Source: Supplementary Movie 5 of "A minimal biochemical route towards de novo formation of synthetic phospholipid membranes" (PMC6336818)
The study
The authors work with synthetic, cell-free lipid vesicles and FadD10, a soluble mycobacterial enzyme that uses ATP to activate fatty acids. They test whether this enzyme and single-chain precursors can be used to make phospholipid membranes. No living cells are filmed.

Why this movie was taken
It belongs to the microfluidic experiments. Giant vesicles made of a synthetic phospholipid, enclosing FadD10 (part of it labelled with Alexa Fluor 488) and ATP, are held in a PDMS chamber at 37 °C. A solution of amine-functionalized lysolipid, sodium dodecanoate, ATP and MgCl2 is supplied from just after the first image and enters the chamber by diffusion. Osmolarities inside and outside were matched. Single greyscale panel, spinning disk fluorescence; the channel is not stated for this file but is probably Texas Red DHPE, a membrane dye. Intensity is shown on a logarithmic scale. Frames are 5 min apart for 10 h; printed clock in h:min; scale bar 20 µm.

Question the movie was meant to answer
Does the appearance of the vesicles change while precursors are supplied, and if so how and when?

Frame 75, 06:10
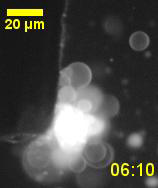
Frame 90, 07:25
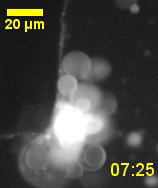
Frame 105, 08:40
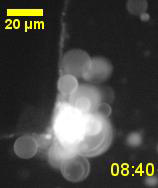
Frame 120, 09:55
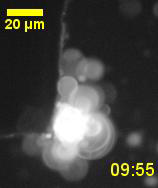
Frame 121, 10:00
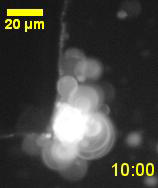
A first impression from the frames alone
A compartment nearly as large as the original vesicle is lost within one 5 min step, while the vesicle inside its outline survives. Seen: the thin wall is about 30 µm across at 08:15 and gone by 08:20. A small irregular outline trails toward the body, and the 13 µm round vesicle remains and then sits farther out. Known: a tense bilayer can rupture, and retained single-chain amphiphiles lower lysis tension. Inference: over-inflation burst the outer membrane and released an enclosed vesicle intact, a growth-then-hatching route to separation not described in the background. Overlap in projection followed by drift of the large vesicle is the main alternative.

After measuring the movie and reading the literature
Large outer bubble collapses, inner bubble stays
In one event in one clump of growing artificial lipid vesicles, a thin outer bubble roughly 30 µm wide or more disappeared within 5 to 10 minutes while a smaller vesicle that appeared to lie inside it survived, but that vesicle stayed beside the clump instead of leaving.

This is one event (1 of 1 such compartment in this movie, 0 of 4 other movies), and the tests that would prove its mechanism, a z-stack, a lumen dye, faster frames and a wider field, cannot be run on the file.

The film shows a giant vesicle of synthetic phospholipid turning into a clump of thin-walled compartments while lipid precursors are supplied. The largest compartment, past the PDMS corner, is roughly 30-38 µm across and cut by the bottom of the frame. Its loss is real: its interior falls from grey 78 at 08:15 to 38 at 08:20 and 34 at 08:25, with 28-31 outside. The PDMS edge does not move, edge sharpness is unchanged and no frame is repeated; one patch registration was noisy and one sharpness patch changed.

The intermediate frame tells most. At 08:20 a small sac lies closely over the smaller vesicle and tails toward the body; by 08:25 it is gone. The smaller vesicle measures 12.6-13.7 µm before and 12.6 µm just after, and moves about 7 µm outward. Specks seen inside the outline vanish. Four to five hours earlier an outer membrane was seen wrapping a vesicle at this place, though that vesicle measured 15-17 µm and the clump jumped afterwards. I infer that a shell around an enclosed vesicle lost its volume by rupture or leak.

Three parts of the first reading go too far. No burst was seen: drainage into the clump would look similar, and other parts of the clump moved in the same step. Over-inflation was not measured; the fitted size is noisy and not rising at the end. Separation was not seen: the vesicle stays beside the clump to 10:00. Drift of the compartment out of view remains possible, because a compartment in Movie 4 vanishes in one step and apparently returns at the edge of the field.

Movie 4 also has a shell that grows around a bright inner vesicle and survives to the end. In control Movie 7 nearly all vesicles are lost in another way, so weak membranes are plausible, by inference only.

The paper's figures of this aggregate stop at 360 min and follow another daughter; the text read does not mention the event. Nearest in print is an outer giant vesicle rupturing under nystatin with the inner one surviving; collapse with release of internal vesicles is described for L-forms and proxy-protocells. What remains new is a single example under precursor feeding, cause unknown.

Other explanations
(1) The compartment detached and left the plane or the field, 0.2. For: the frame bottom already cuts it; in Movie 4 a faint compartment vanishes in one step (10:55-11:00) and what looks like the same one is at the lower left at 11:15; Movie 6 vesicles travel tens of pixels in 5 min; a faint blur near (25,173) in frames 103-105 could be a defocused vesicle. Against: the transient sac at frame 101 and the earlier wrapping. (2) Lumen drained through a neck into the body without a burst, 0.18. For: the right side of the body and the double vesicle rearranged in the same step. Against: body area above grey 150 rose only 2 % (3047 to 3109), a weak test because of projection and saturation. (3) Focus, stage or splice artefact, 0.02 (with the two exceptions listed under observation). Separately, overlap in projection so that nothing was enclosed, about 0.25, may combine with any of these; against it, the envelope at frames 41-50.

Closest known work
Nearest opened: PMC12464136: outer giant vesicle ruptures in nystatin (193-195 s) and the inner vesicle survives to about 293 s. Same physical outcome; differs in trigger (pore former) and pre-made nested vesicles. PMC3368840 (opened): Listeria L-form mother cells collapse and release intact internal vesicles, interpreted as reproduction; living cells. PMC10963365 (opened): Gram-positive proxy-protocells release daughters by rupture of the cell or vesicle membrane; bacterial. Seen as abstracts only: PMC11805505 ('torn bag' release), PMC8188222 and PMC11481189 (giant vesicle collapse), PMC4197780 (osmotic swell-burst). Left as new, at most: one such event in vesicles fed with reactive phospholipid precursors, with cause untested. The search was 7 queries of titles and abstracts in open-access papers.

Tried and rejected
Stage drift, focus jump and duplicate frames: rejected on the PDMS edge and sharpness, with the noisy static-vesicle shift and the corner-line sharpness as exceptions. Transfer of the whole volume into the body: not supported, weak test. Automated search for sustained dimming: found this event (1001 px) but also larger early ones in the same movie (frames 3 and 4) and flagged steps in all movies, so it is not specific; of the flagged steps viewed, Movies 3, 4 and 6 looked like motion, brightness change or drift, and Movie 7 like spreading, merging and loss of nearly all vesicles at about 05:00-06:00. Threshold sizes for the uncovered vesicle (15.4-16.2 µm) were replaced by one edge method before and after. The inner-vesicle fit in a check fell to 9.7 µm in frames 94 and 96, the lower part of its search range, and was redone with a narrower range.

